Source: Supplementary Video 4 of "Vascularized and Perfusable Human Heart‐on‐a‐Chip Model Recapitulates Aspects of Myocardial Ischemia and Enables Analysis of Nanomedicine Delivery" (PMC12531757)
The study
The authors co-culture human iPSC-derived cardiomyocytes, cardiac fibroblasts and cardiac microvascular endothelial cells in a fibrin gel in a microfluidic chip with perfusable vessels. They use the vasoconstrictors angiotensin II and phenylephrine (AngII/PE) to model myocardial ischemia and test drug-loaded liposomes.

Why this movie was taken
To follow spontaneous calcium activity in a chip over a week. Cardiomyocytes express the calcium sensor GCaMP6f (green, brighter when calcium rises); the other cell types carry no stated marker here. Four panels show day 0 (baseline, top left), day 1 (top right), day 4 (bottom left) and day 7 (bottom right), played side by side. The printed clock runs from 00:00 to 00:29, taken as seconds. Wide-field fluorescence, 37 °C; scale bars 300 µm. The condition is not labelled: AngII/PE without liposomes is most likely, but an untreated healthy chip (Video 3) or AngII/PE plus liposomes (Video 5) cannot be excluded.

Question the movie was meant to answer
What is the spontaneous calcium activity of the cardiomyocytes like on each day, and does it differ between days?

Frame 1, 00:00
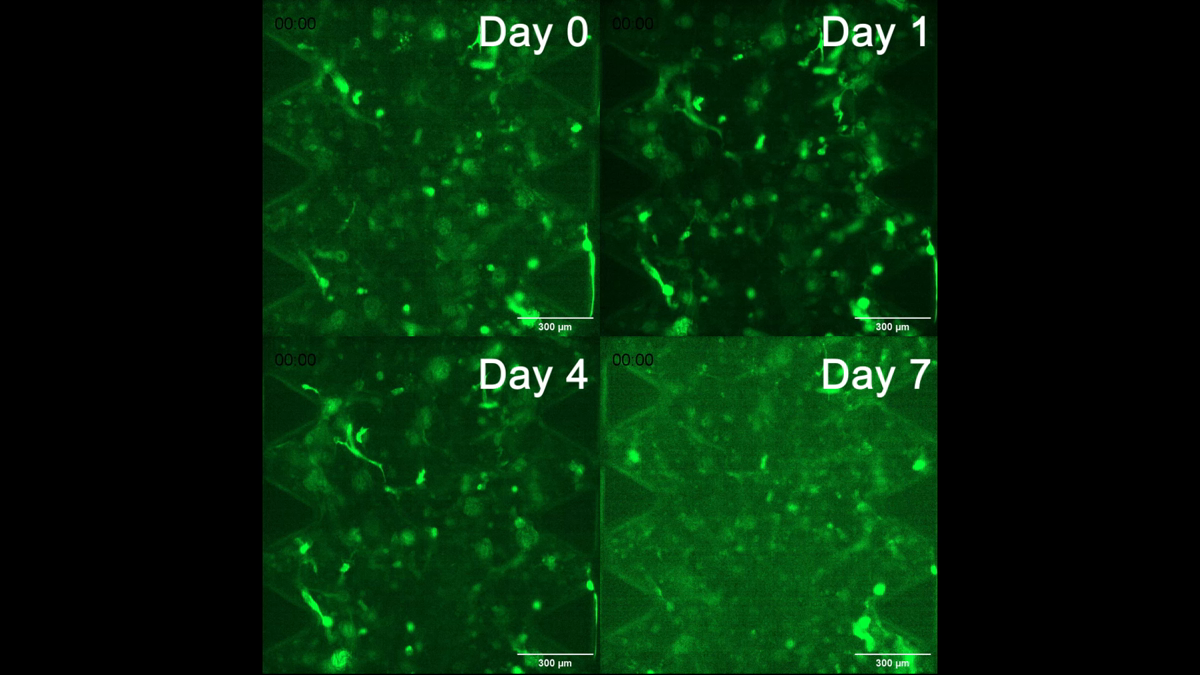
The tissue is a small human heart model in which iPSC-derived cardiomyocytes sit in fibrin with cardiac fibroblasts and microvascular endothelial cells, held between the chip's posts, the dark wedges along both sides. In a cardiomyocyte, each spontaneous action potential opens L-type calcium channels, and the entering calcium releases more from the sarcoplasmic reticulum through ryanodine receptors. SERCA and the sodium-calcium exchanger then clear it. GCaMP6f should brighten and fade with each cycle, and cells joined by gap junctions can fire together. If this chip received AngII/PE, Gq-coupled receptors on vessel-supporting cells and on the cardiomyocytes themselves could disturb this rhythm, but the condition is unlabelled.

At this instant the GCaMP6f-expressing cells are scattered as rounded bodies, larger dim cells or clusters, and a few elongated cells, rather than aligned as continuous muscle. The same forked cell and the long cell near the lower left post recur on days 1 and 4, so the same region was followed. By day 7 fewer cells stand out and the forked cell is no longer distinct, which could mean cell loss, weaker reporter signal or a focus change; the raised haze may be display scaling. One frame cannot separate high calcium from high sensor expression, so beating remains untested.

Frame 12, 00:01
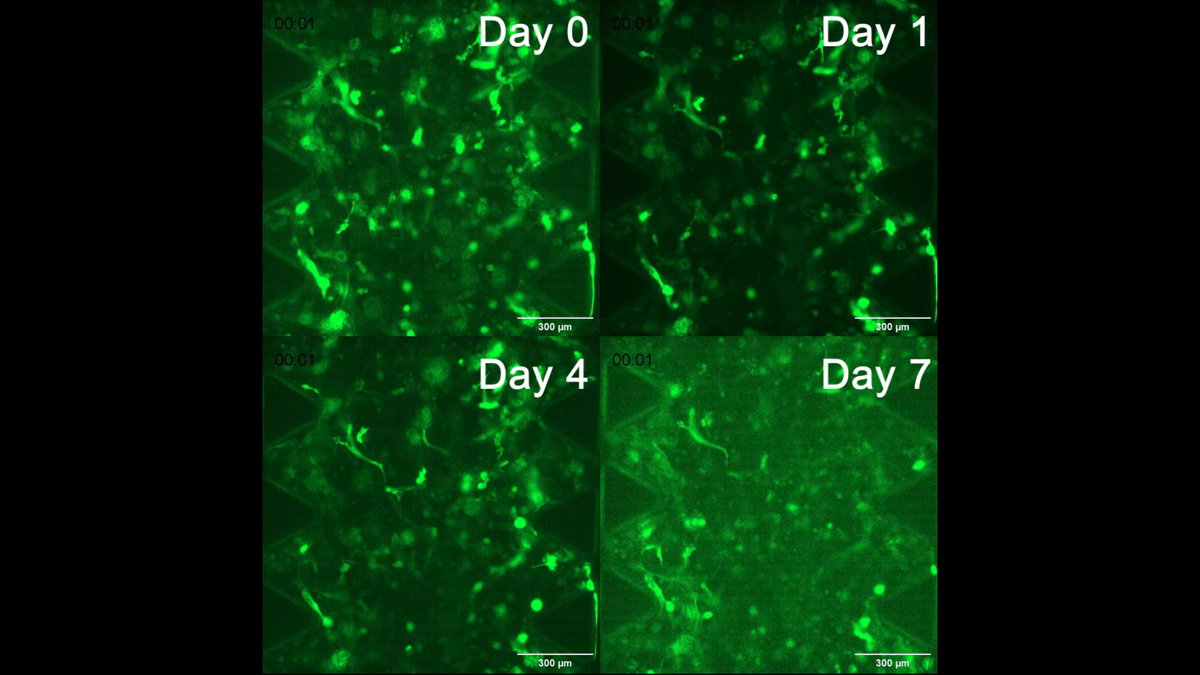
The cardiomyocytes are firing as a coupled network: on day 0, calcium release starts around the long cell by the lower left post, then recruits the forked cell, the middle of the tissue and finally the upper right cells. This ordered spread covers roughly a millimetre in about a second. That is probably too fast for calcium diffusing from cell to cell, and suggests action potentials passing through gap junctions. It is far slower than conduction in native myocardium, perhaps because these cells are sparse and loosely joined.

On day 7 a wave also rises from the lower left and reaches the forked cell, so that cell was at low calcium earlier, not lost; the right side has barely responded yet. On day 4 the right-hand cells light up while the lower left cells fade, as expected if the wave crosses the same way. Day 1 mostly dims, consistent with calcium clearance after an earlier wave. The panels are at different phases, so their brightness cannot yet rank the days.

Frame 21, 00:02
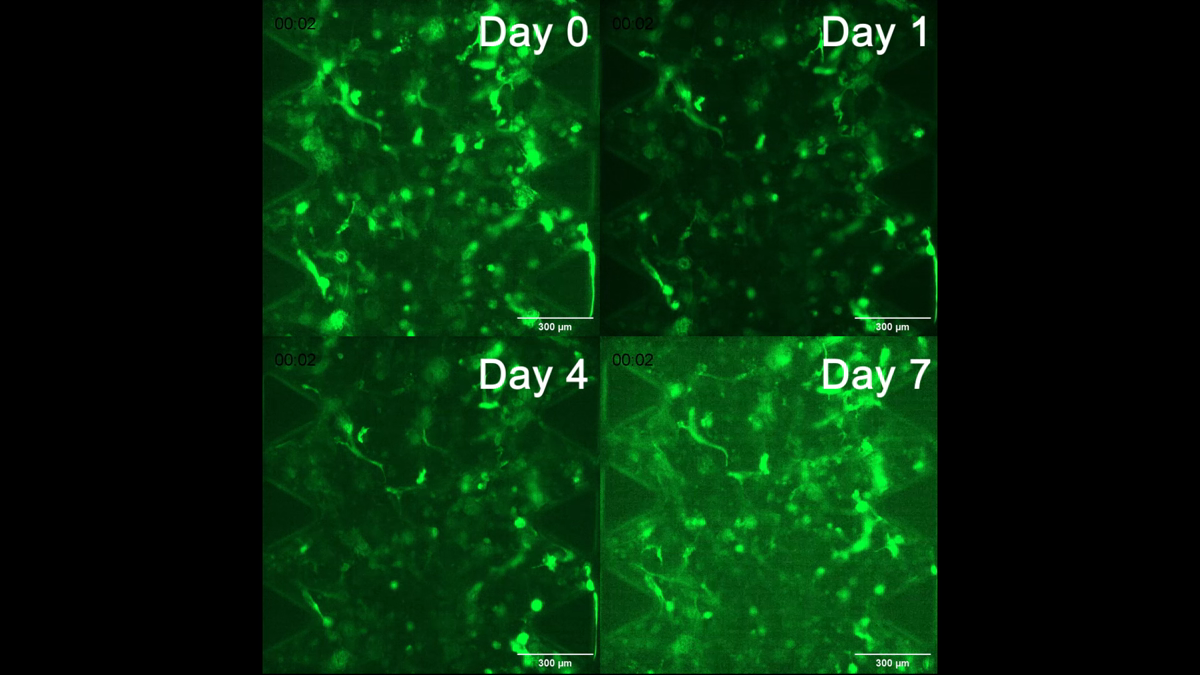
The day 7 network is completing its wave: the middle cells fire after the forked cell, then the chain beside the right post and the upper right cells rise within a fraction of a second. These right-hand cells were almost invisible at rest, so here low calcium, rather than cell loss, explains much of the earlier sparse appearance. The forked cell is still bright as the right side fills, so its transient outlasts the crossing, probably because SERCA and sodium-calcium exchange clear calcium more slowly than excitation spreads.

On day 4 clearance now follows across the middle and right. Two round cells there still hold high calcium: the upper one rose with the front and the lower one about half a second behind it, so both are in long transients that also saturate the display. On day 0 the cells by the right post fire last.

Most day 1 cells keep dimming, yet a ring-shaped cell near the lower left post and cells by the upper left post brighten. They may be late responders, local firing or the start of another wave.

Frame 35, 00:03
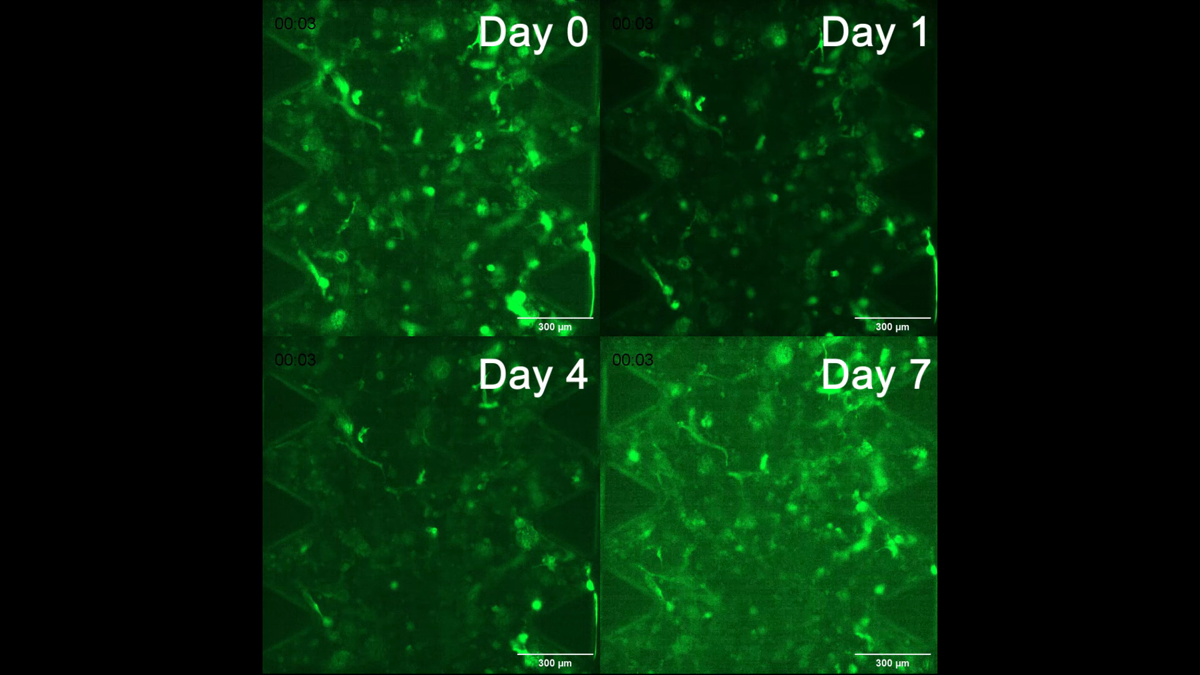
The network is mostly clearing calcium now, and slowly: the day 0 middle and right-post cells and most of the day 7 network have lost only about half of their rise one to one and a half seconds after their peaks. That is slow for heart muscle and probably reflects the limited SERCA activity typical of immature iPSC-derived cardiomyocytes, with a smaller contribution from GCaMP6f's own release of calcium.

Some cells fire outside the shared wave. On day 0, a cluster by the lower right post rises sharply and stays bright while its neighbours relax. The upper part of the forked cell, perhaps a separate cell lying over it, also fires alone on days 0 and 4. On day 7, a lone round cell rises near the left post as the wave fades. These cells may be poorly coupled and pacing themselves, or reached late through a roundabout path.

On day 1, scattered large, speckled cells brighten without a travelling front, which favours local firing over a new wave. A similar cell beside the right post lights up on day 4, where the upper of the two bright round cells has now dimmed while the lower is still high.

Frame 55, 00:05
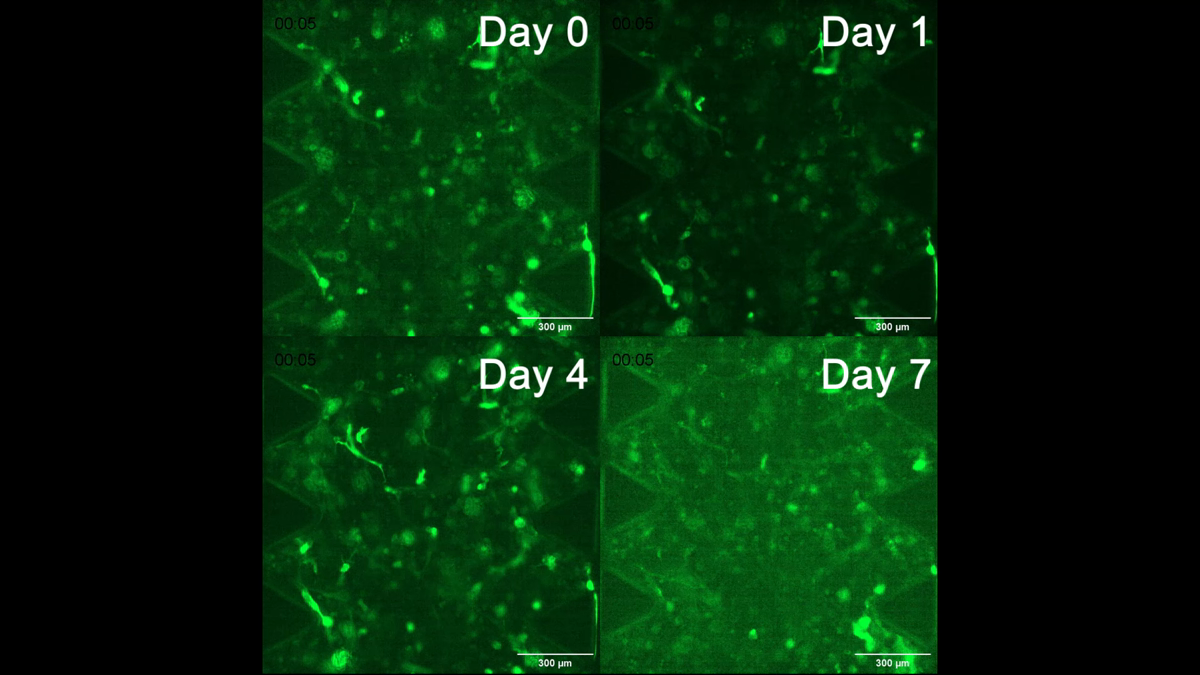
The network is starting a new beat on day 4, from the same place as before. Calcium rises in the long cell and its neighbours by the lower left post and fills the forked cell within a few tenths of a second. The front then pauses for about half a second before the middle cells fire at 00:05, and the right side follows almost at once. The pause suggests a weakly coupled border between the left group and the rest. The right side last fired just over five seconds ago. On day 1 the same long cell and its neighbours are now rising, probably beginning the next wave.

Day 0 and day 7 are mostly relaxed, but some cells near the right posts fire on their own. The lower right cluster rises on day 7 only after its wave has faded, as it did on day 0. The large speckled cell beside the right post brightens on day 0 about three seconds after it rose near the time of the wave, so it fires twice within one network beat. That favours independent pacing for this cell, while delayed recruitment through weak coupling could still explain the cluster.

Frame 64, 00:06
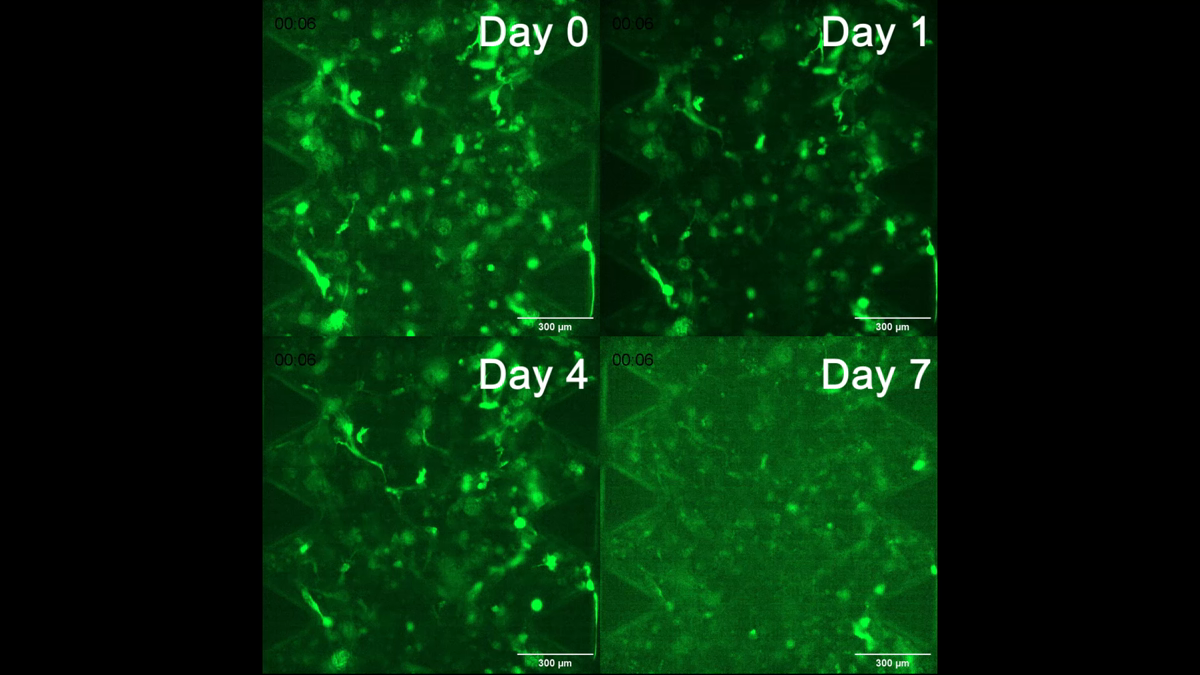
The cardiomyocyte networks of days 0 and 1 are each firing a new beat along the route seen before. On day 0, calcium rises in the long cell by the lower left post, then in the forked cell, the middle cells and finally the upper right and right-post cells, crossing about a millimetre in roughly 0.8 seconds. Day 1 repeats this sequence, confirming that the rise at 00:05 began a wave. The shared starting region strengthens the case for a stable pacemaker site. Day 0 beats are 5.3 seconds apart; day 1 waited more than six.

On day 0, the large speckled cell and lower right cluster do not rise with the front, so they remain out of step, through long delay or independent pacing. On day 4, the lower left relaxes while both right-hand round cells flare again, the upper with the front and the lower about half a second later, as in the previous beat. Day 7 stays quiet as its lower right cluster clears calcium.

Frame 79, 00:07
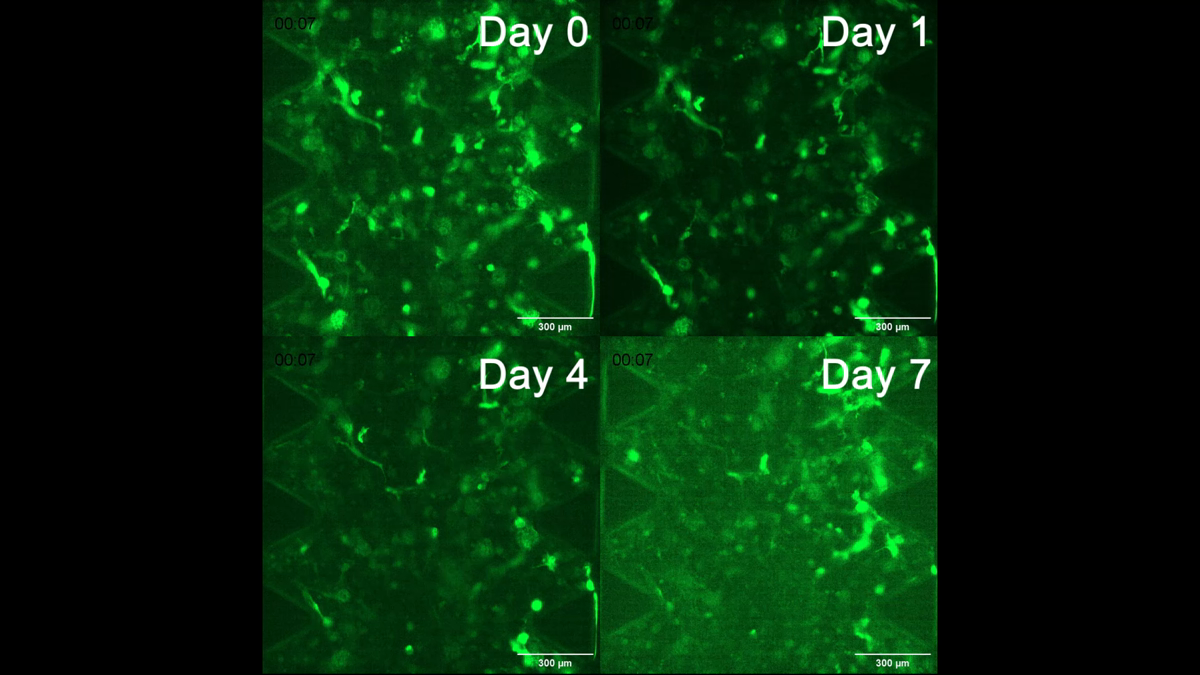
The day 7 network is firing again, but this beat starts on the opposite side. Calcium rises first in the round and star-shaped cells beside the right post, then within a few tenths of a second in the upper right cells and the short cells in the middle. The forked cell and the long cell by the lower left post remain dim. My stable lower left pacemaker therefore does not hold for every day 7 beat. A second group of cells may have reached threshold first, or excitation may have arrived from outside the view. The right side last fired nearly six seconds ago, so its cells have probably recovered excitability. A lone round cell by the left post also rises, ahead of any visible front reaching it.

Elsewhere the waves are clearing. On day 4 the lower right cluster flares almost a second behind the front, as it did last time, which fits delayed recruitment. The large speckled cell beside the right post does not fit: on day 0 it has now fired three times, about three seconds apart, faster than the 5.3-second network beat, so it probably paces itself.

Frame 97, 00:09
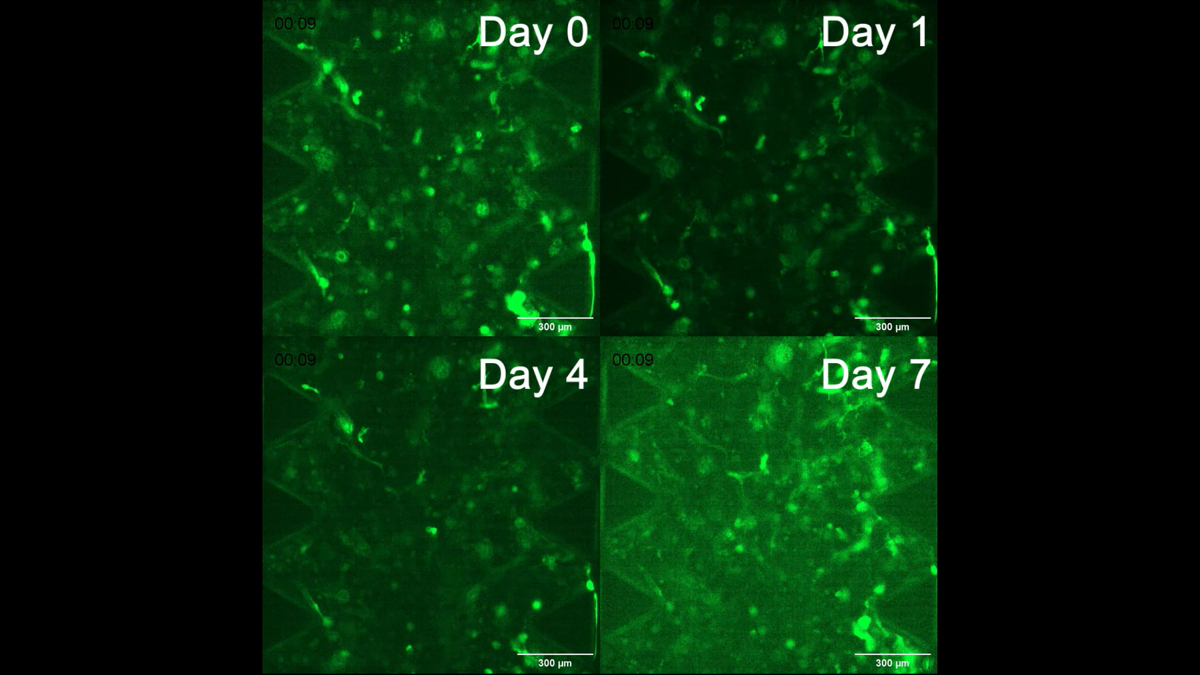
The day 7 beat that began on the right has spread into the middle, where the short cells fire soon after the right-post chain, and now fades. Two large dim cells just below the forked cell rise last, about 0.9 seconds after the start. The forked cell and the long cell by the lower left post do not respond: any rise is under about two per cent of the one they showed in the first wave, too small to be a hidden beat. Excitation probably fails in this direction because too few coupled cells supply current to the left group.

The lower right cluster now looks less like a delayed follower. Its lag behind the wave has grown on day 0, from 1.6 to 2.1 seconds, and shrunk on day 7, from 2.2 to 1.8, as expected if it keeps its own rhythm. On day 1 it is clearing calcium. On day 0 the ring-shaped cell and a speckled cell by the left post also rise late, and a small cell by the upper left post lights up on days 0, 1 and 4.

Days 0 and 1 are otherwise relaxing. On day 4 the upper part of the forked cell brightens ahead of the long cell. It last fired just under four seconds ago, and again four seconds before that, so it probably runs independently of the wave.

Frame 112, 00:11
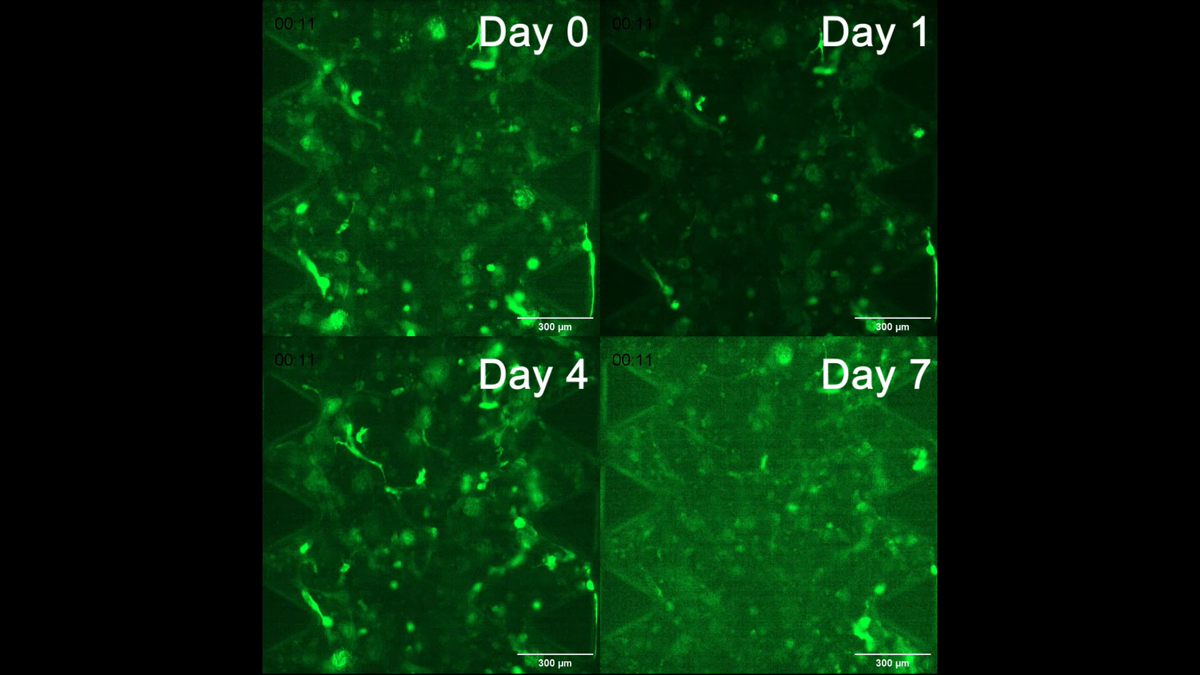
The day 4 network fires its third beat, again led by the lower left post. Calcium rises in the long cell there and spreads along the whole forked cell within a few tenths of a second. The front then pauses for about half a second, as in the last beat. A round cell in the centre fires first after the pause, then the short middle cell, and the right side follows about 0.3 seconds later. The cell just beyond the forked cell's tail, although closest to it, fires only after the short middle cell. The wave therefore probably fails to cross at that tail and reaches the right side through the centre, where a few joined cells must charge a larger group. The beats come 5.2 to 5.5 seconds apart, a steady rhythm.

Day 0 begins its next beat in the long cell and its lower left neighbours while the forked cell is still dim. The speckled right-post cell fires before the front reaches that side, in keeping with its three-second rhythm. Day 7 relaxes without recruiting the left, supporting block. A far-right cell brightens on days 1 and 7; on day 1 it last fired almost nine seconds ago, slower than the network, so it probably paces itself.

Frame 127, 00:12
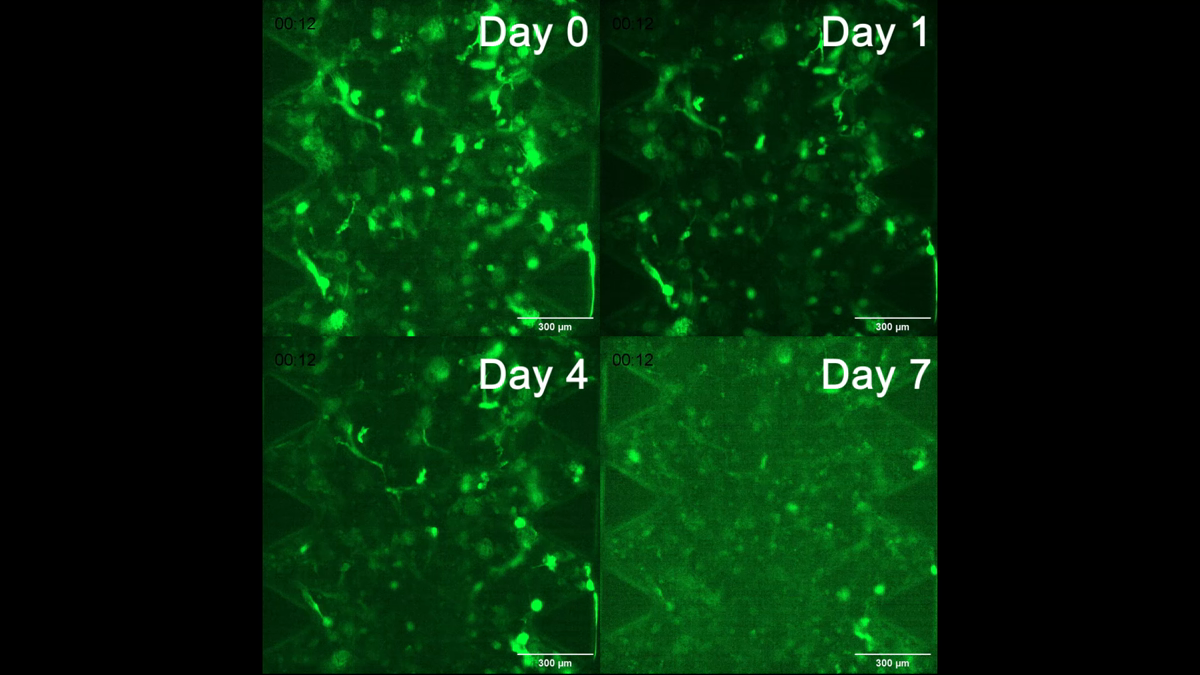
The day 0 and day 1 networks fire their next beats along the familiar route, so the lower left region paces both again. On day 0, excitation passes from the long cell to the forked cell, and the cell beyond its tail and the short middle cell fire within about a tenth of a second. The upper right and middle cells follow, and the right-post chain fires last, about half a second after the forked cell. The crossing at the tail, which seemed to fail on day 4, therefore works on day 0. Day 1 follows 0.8 seconds behind. The intervals are 5.3 seconds on day 0 and 6.4 on day 1.

On day 4, the left side clears calcium while the lower round right-hand cell flares, followed by a far-right cell and the lower right cluster. The round cell and the cluster have lagged the front by similar times in each beat so far, which here still fits weak, slow coupling.

The day 7 network stays quiet, yet the lone cell by the left post fires again, as near 00:03 and 00:07. Its roughly four-second rhythm, now without a visible wave, favours independent pacing. The day 1 speckled cell by the right post brightens about 0.8 seconds before its neighbours, so it too probably paces itself.

